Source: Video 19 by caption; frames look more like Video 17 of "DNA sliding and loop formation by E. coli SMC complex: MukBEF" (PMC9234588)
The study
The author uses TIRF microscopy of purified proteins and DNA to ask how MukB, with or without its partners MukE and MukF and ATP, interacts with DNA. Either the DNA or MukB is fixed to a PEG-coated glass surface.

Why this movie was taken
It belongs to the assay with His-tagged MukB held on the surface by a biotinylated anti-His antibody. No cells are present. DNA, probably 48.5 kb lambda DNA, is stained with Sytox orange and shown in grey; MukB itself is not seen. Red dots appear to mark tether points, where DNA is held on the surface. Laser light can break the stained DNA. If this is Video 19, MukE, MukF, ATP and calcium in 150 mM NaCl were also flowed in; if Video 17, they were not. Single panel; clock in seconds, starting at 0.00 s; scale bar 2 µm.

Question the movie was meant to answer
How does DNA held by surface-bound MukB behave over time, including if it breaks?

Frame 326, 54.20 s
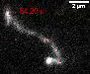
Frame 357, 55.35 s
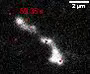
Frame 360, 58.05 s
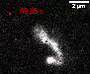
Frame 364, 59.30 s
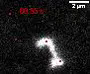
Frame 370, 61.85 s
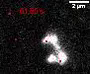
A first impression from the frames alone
Anchors empty in order from one cut end, as if the end threads out of each grip. Seen: after the cut, DNA leaves the fourth grip by 54.2 s, the far anchor at about 59.05-59.35 s and the middle anchor at about 69.7-71.1 s. That is their order along the chain from one free end. The tail beyond each of the last two anchors loses signal before release. The end anchor, with a loose arm on either side, keeps its DNA to 75 s. Independent unbinding of three grips would give this exact order in only about one of six cases. Inference: the grips may encircle DNA or bind it loosely, so that a free end is needed for escape. Established in earlier work cited in the notes: MukB retains circular DNA better than linear DNA after a salt wash. This is one molecule with MukB unseen, and lower tension or overlap of coils could mislead.

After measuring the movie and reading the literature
Cut DNA comes off its anchors in order
In one filmed DNA ring, a break is followed by release from three of four protein anchors in order from one free end, which is what the source paper itself reports and plots from this same molecule.

The mechanism cannot be settled from these files: that would need release order over many cut molecules, blocked against free ends, or visible MukB. The observation is real, and it is the source paper's own result from this same molecule.

A ring of DNA held at four MukB-coated points breaks at about 54 s. Three of the four points empty, in chain order from one cut end: the bend between frames 325 and 326, the far anchor at frame 357 (59.35 s) and the middle anchor at frame 427 (about 71.1 s). The fourth keeps its DNA. The middle anchor nearly lets go in frames 419-420.

This is one molecule, and order alone is weak. A cut makes two free ends, so 8 of 24 orders would pass as end-consistent, or 4 of 6 if the bend simply went with the cut. Stronger evidence is that the tail shrinks before release at both anchors where it can be measured: -1494 counts/s at the far anchor and -2811 at the middle one, against pre-cut spreads of 246 and 630, whichever boundary is used. Plain unbinding should leave the tail unchanged. Sliding therefore probably contributes (about 65%).

Several results speak against a clean account. At the far anchor the rest of the molecule gains over three times what the tail loses, so signal is not conserved. At the middle anchor the loss is mostly late and the gain is smaller than the loss. The far anchor still held about 7,000 counts, where one strand should give about 2,400, and lost them in two frames. The bend emptied in one. The plasmid movie's first anchor does not decline before its sudden loss, while the two-point lambda movie declines slightly. Release after a break appears in both, but with two anchors each, neither tests order.

Encirclement by MukB is inferred; loose charge-based contacts could slide as well.

Fig. 4F numbers these four points, gives these times, plots points 2 and 3, and states sequential release by sliding; its plot also shows the abrupt last drop. The text proposes entrapment, reports only two circular lambda DNAs and gives about 2 kbp/s; Fig. 5 builds a ratchet model on it. File numbering, two ahead of the movie list, makes this Video 17, MukB alone. In print elsewhere, MukB keeps circular but not linear double-stranded DNA after high salt, and cohesin leaves cut lambda DNA. Nothing but measured caveats is left as new.

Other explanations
1. Independent unbinding, in order by luck. Order alone barely argues against it: a cut makes two free ends, so 8 of 24 orders of four anchors (1/3) are end-consistent, or 4 of 6 (2/3) if point 1 went with the cut (my count; the first reader's 1 in 6 is too strict). Tail shrinkage argues against it as the whole story. About 15%.
2. Sliding, then unbinding of a remaining short tail. Fits the abrupt end at point 2 and overlaps with the best explanation. About 40% for point 2.
3. Weak charge-based contacts that let DNA creep, no ring. Not excluded by any movie; the paper argues against it from weak binding of MukB fragments (Fig. S3 legend).
4. Apparent tail loss from height in the TIRF field, coil overlap or saturation. The unmatched gain at point 2 shows that visible signal does change, and 25-30 of about 100-140 pixels beyond point 3 are saturated at frames 365-381. About 20% as the main cause of the measured decline.
5. MukB leaving the glass with the DNA. Untestable, MukB unseen; it would not shrink the tail beforehand.

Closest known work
PMC9234588 (opened), the source paper: same molecule, order and sliding and entrapment reading. Left as new: nothing but the tail measurements and their caveats.
PMC4937444 (passages opened): MukB in bulk keeps circular but not linear double-stranded DNA after a high-salt wash, and tests release by linearization of single-stranded circles. Same topology idea; bulk, no release order.
PMC5167347 (passages opened): single-molecule human cohesin is released from 89% of 104 lambda DNAs after cutting, and when DNA breaks spontaneously. Same dependence on intact DNA; different protein, and the DNA is fixed there.
PMC8669397 (search abstract only): MukBEF structure with DNA threading the ring.

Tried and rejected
Step-versus-ramp fits of anchor discs favoured a ramp at points 2 and 3 (BIC gains 30 and 9.5), but the point 3 disc is flat before frame 413, so region sums with pre-cut controls were used instead. 'DNA lost equals DNA gained' was tested and not upheld, so I dropped any claim of a measured transfer and any sliding speed. Plasmid (mmc17) first anchor: no decline before loss (slope +116/s; first third 5429, last third 6492), then about 6,700 to 1,500 in one frame (214-215), which counts against gradual sliding there. mmc18 right point: about 7,500 to 5,000 before loss at about frame 70, but bleaching was not separated out. Single molecules in mmc20 and mmc21 were not scored.

